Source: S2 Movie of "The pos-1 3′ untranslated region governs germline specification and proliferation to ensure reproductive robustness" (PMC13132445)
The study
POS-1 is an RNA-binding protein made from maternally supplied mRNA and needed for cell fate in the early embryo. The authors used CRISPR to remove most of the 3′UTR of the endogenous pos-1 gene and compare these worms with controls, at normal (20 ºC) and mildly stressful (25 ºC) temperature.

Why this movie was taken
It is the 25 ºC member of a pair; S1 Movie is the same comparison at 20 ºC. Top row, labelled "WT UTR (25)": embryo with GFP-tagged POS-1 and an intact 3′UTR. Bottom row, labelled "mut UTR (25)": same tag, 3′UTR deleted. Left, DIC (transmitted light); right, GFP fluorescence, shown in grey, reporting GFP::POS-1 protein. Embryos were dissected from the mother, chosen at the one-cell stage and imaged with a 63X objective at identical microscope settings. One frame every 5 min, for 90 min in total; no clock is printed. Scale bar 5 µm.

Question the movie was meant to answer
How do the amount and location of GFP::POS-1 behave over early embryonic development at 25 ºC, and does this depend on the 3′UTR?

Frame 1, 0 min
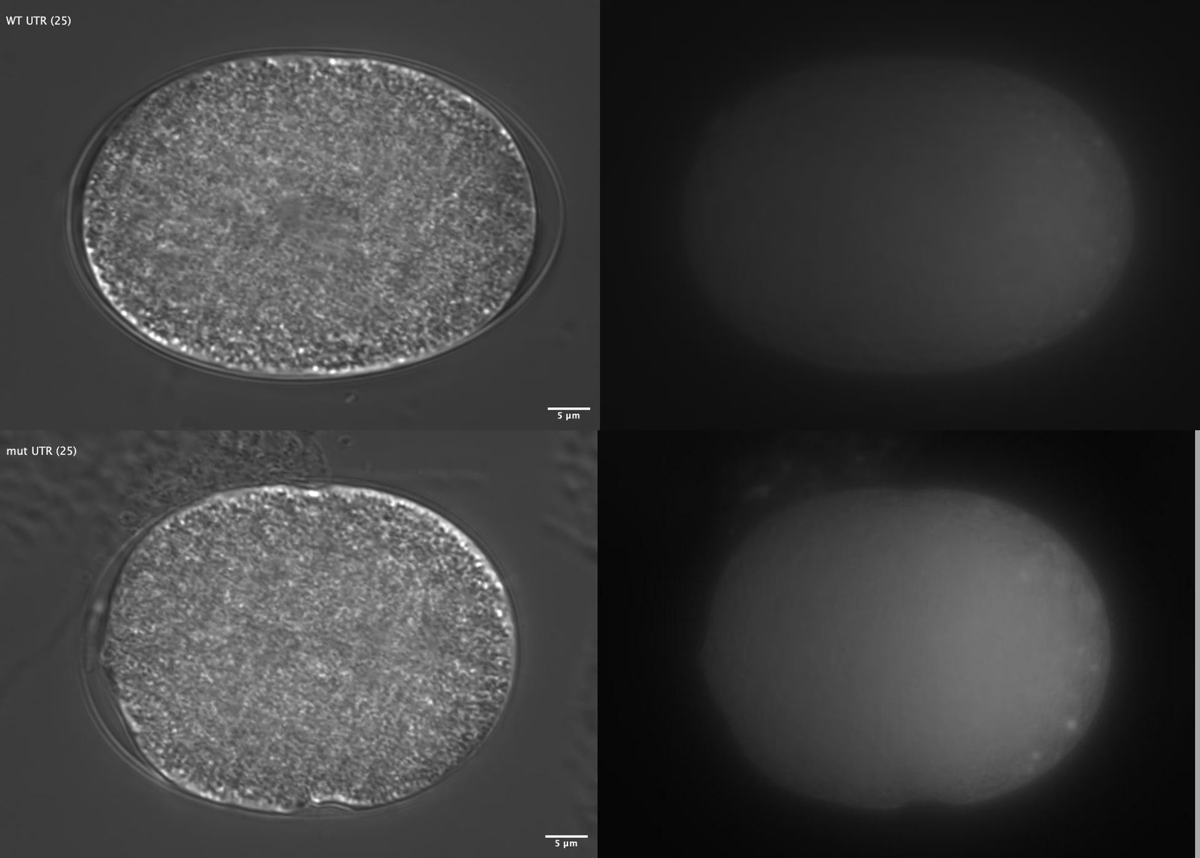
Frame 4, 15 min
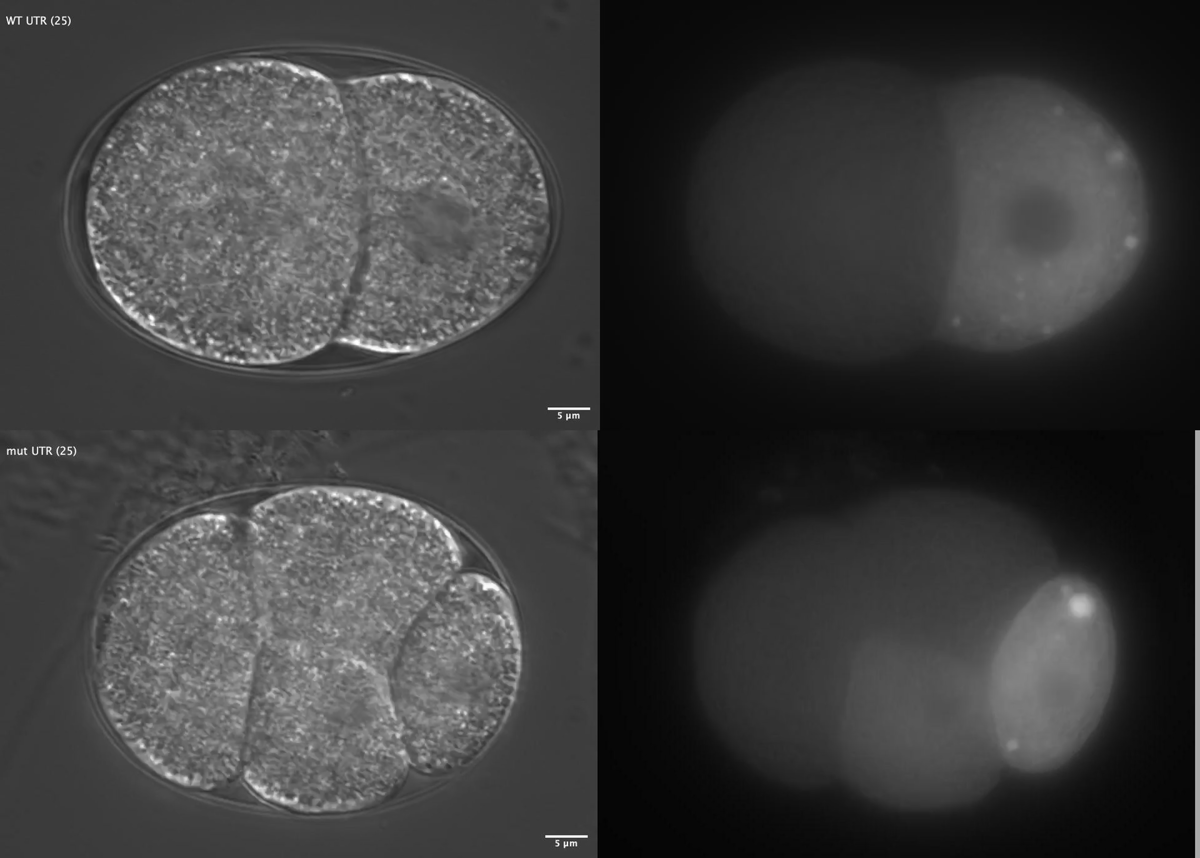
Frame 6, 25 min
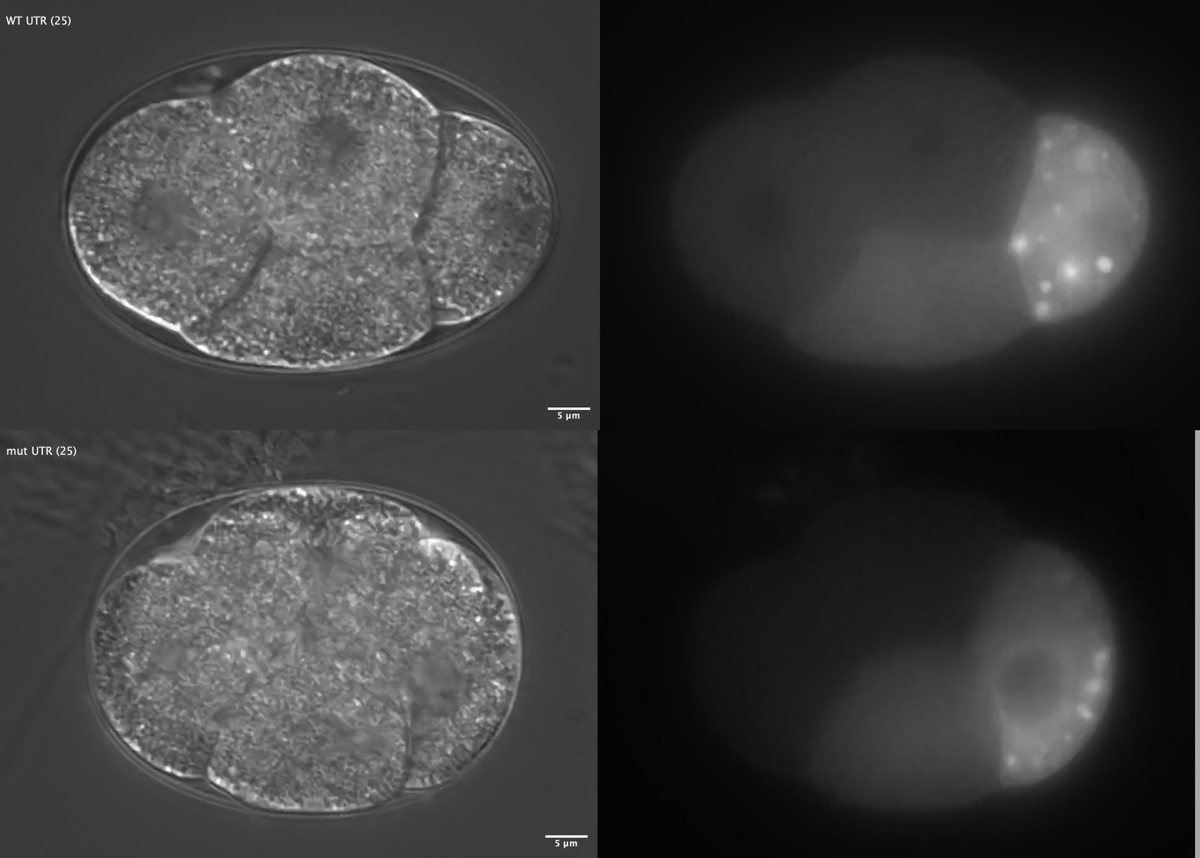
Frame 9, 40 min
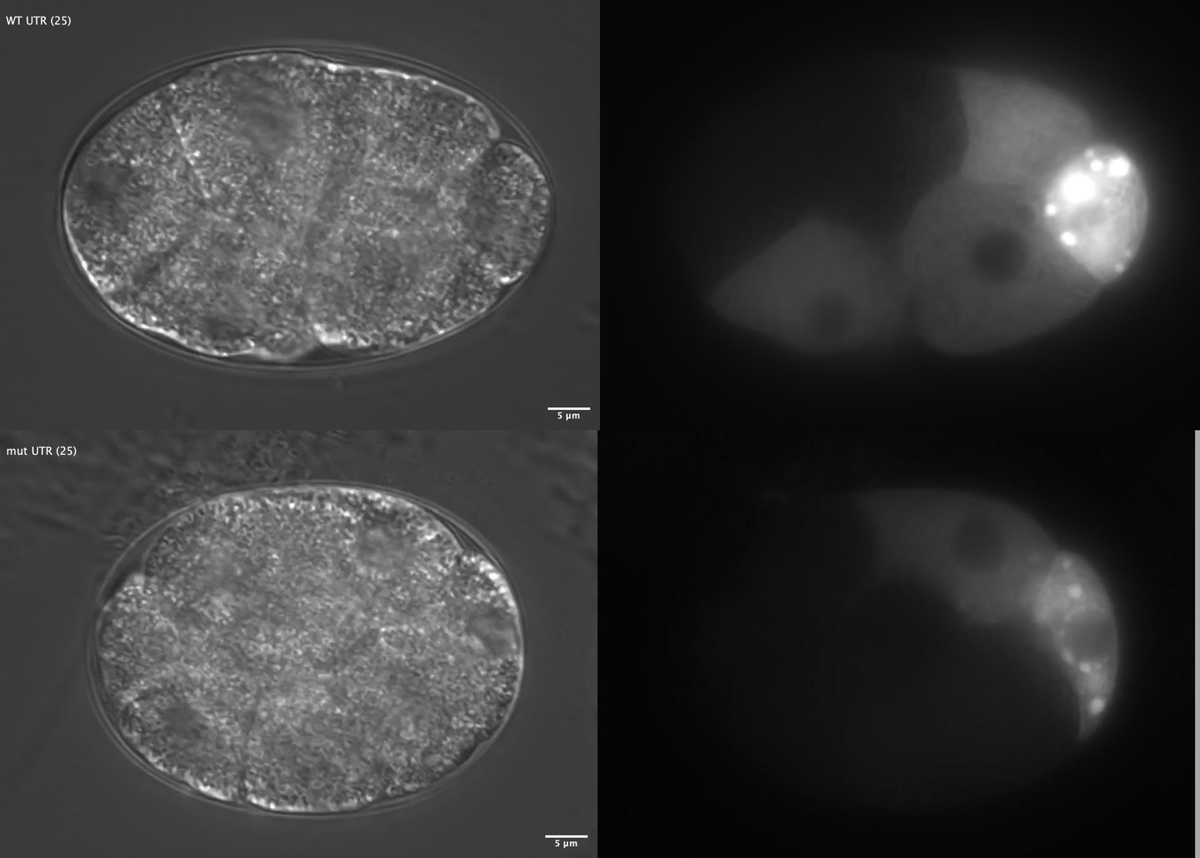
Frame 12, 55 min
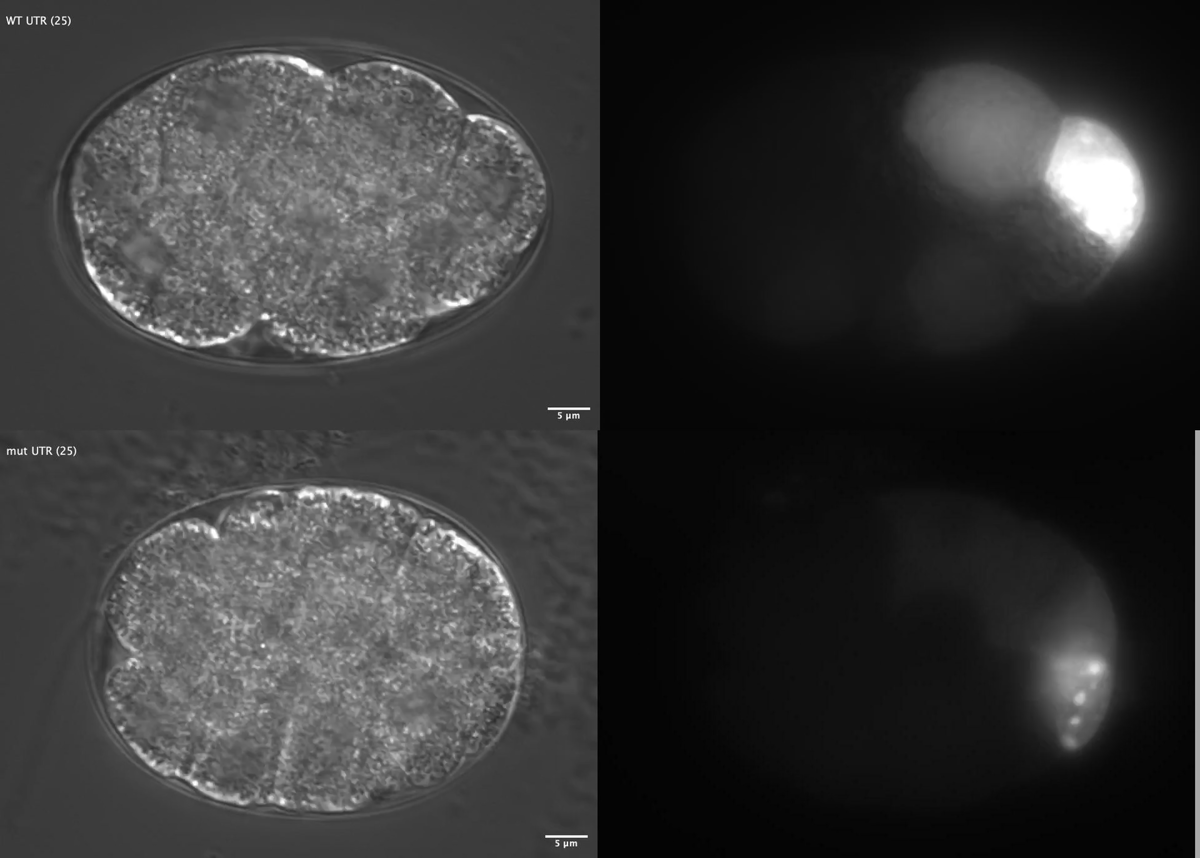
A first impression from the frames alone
The 3′UTR deletion gives early POS-1 excess, then a late germline deficit. Frames: the mutant zygote starts clearly brighter, yet mutant P3 and P4 end far dimmer than the control's, which climb into saturation. The mutant's ~10 min lead cannot explain this, because stage-matched P3 and D still differ. Inference: the 3′UTR may have opposite roles, restraining translation in the oocyte or zygote and then supporting translation or mRNA stability in the embryo. Alternatively, early unrepressed translation could use up or destabilise the mRNA, so that one defect produces both phases. One embryo per genotype.

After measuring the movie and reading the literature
Early POS-1 surplus becomes a later shortage
Worm embryos lacking most of the pos-1 mRNA's tail region (3′UTR) start with about twice the normal POS-1 protein but end with less than normal, a reversal the authors themselves plot and interpret.

The mechanism cannot be tested from these movies: that needs pos-1 mRNA and protein-synthesis measurements in staged embryos. The P3 deficit also failed to repeat in the one other movie.

In worms, pos-1 mRNA is made by the mother, kept silent in her germline and translated after fertilisation. The first reader saw that an embryo without most of the pos-1 3′UTR begins with too much POS-1 and finishes with too little in the germ lineage.

The whole-embryo reversal is real, in 2 of 2 mutant/control pairs. At 25 ºC the mutant zygote is twice as bright as the control. The control's total rises for 30 min and then falls; the mutant's only falls, and the curves cross at 15-20 min. At 20 ºC they cross near 60 min. The control saturates late at 25 ºC, which can only hide part of the gap.

In the germ lineage the 25 ºC pair shows the deficit at matched stages: P3 at birth is 188 in the control and 100 in the mutant, and P4 is clipped in the control but about 112-131 in the mutant. The mutant cell stays roughly flat from P1 to P4 while the control climbs at least threefold, so this is more a failure to build up than a collapse. That rests on one embryo each in one focal plane. At 20 ºC mutant P3 matches the control. A check of signal within P3 was mixed: the 25 ºC control gains in 5 of 6 integrated measures, the mutant has no consistent change, and the 20 ºC control barely gains. I therefore do not claim proven synthesis in P3.

The source paper reports the main finding outright. Figure 4D plots it over 7-10 embryos per condition, significant early and late at 25 ºC; at 20 ºC the late deficit is only a trend. The authors conclude that the 3′UTR represses POS-1 in the germline and enhances it after fertilisation, which is the reader's first interpretation. Figure 5D also shows dim POS-1 in mutant germ cells.

On cause, adult RNA at 20 ºC shows 3.5-fold less pos-1 mRNA in the mutant, and the authors infer both stabilising and repressing elements. Too little inherited mRNA is the simplest reason for the late shortage (my inference, about 60%). Lost translational activation, mRNA destabilised by premature translation, or faster protein decay remain possible. The same laboratory's mex-3 work found a similar pattern.

What remains new is a small, unreplicated cell-level description. The finding is ordinary and already published.

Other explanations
A. Loss of 3′UTR-dependent translational activation per mRNA in embryos (reader's first option; the paper says 'enhances'). For: control rises, mutant does not, 2 of 2 pairs. Against: nothing direct; the mRNA loss makes it unnecessary. Untested. Main cause about 15-20%.
B. Premature translation destabilises the mRNA, so one defect gives both phases (reader's alternative). For: high protein with low mRNA. Against: mex-3 spr10 had modestly raised protein with unchanged mRNA, though its derepression was weaker. Untested. Main cause about 10-15%.
C. Faster protein decay in the mutant. For: steep whole-embryo fall. Against: P-cell concentration roughly holds. Movies show only the net of synthesis and decay, so not excluded. About 10%.
D. Developmental lead. Rejected as the full explanation in the 25 ºC pair: stage-matched P3 and P4 still differ about twofold.
E. Scaling, bleaching, focus, saturation. Identical settings stated; saturation works against the finding; background-subtracted cohort data agree. Under 3% for the reversal.
F. Single-embryo variation, cell depth or shape. Excluded for the whole-embryo reversal by the cohort; open for every per-cell number.

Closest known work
Nearest: PMC13132445 (source, opened), which reports the same reversal and dual-role model at whole-embryo level. What is left is only the cell-by-cell description, from one embryo per genotype per temperature.
PMC8412283 (mex-3 3′UTR, passages opened): deletion raises germline protein, lowers mRNA; repressing-plus-stabilising model. Same logic, other gene.
PMC12710607 (mex-3 3′UTR and heat, passages opened): less MEX-3 in late oocytes and embryos and faster loss at 25 ºC, despite germline excess. Differs: deficit precedes fertilisation.
PMC9686995 (passages opened): high POS-1 in P4 is maintained redundantly by MEG-1/2 and MEG-3/4; no pos-1 3′UTR test.
PMC13286378 and PMC7358130 (passages opened): background on maternal mRNA control; returned passages do not report this effect.

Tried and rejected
Withdrawn after a check: the claims that mutant P3 loses total signal, and that the fixed threshold agreed with this contrast (in a check control also falls, 367 to 337). Segmented integrals of the mutant change sign with threshold, as the mask shrinks to granules; fixed disks are flat.
Rejected: developmental lead, saturation and background difference as causes of the reversal. Not general: P3 deficit (absent in the 20 ºC pair). Also against a simple 'mutant P cells only hold steady' rule: in S1 the mutant P3 disk signal falls about 20% (123 to 99).

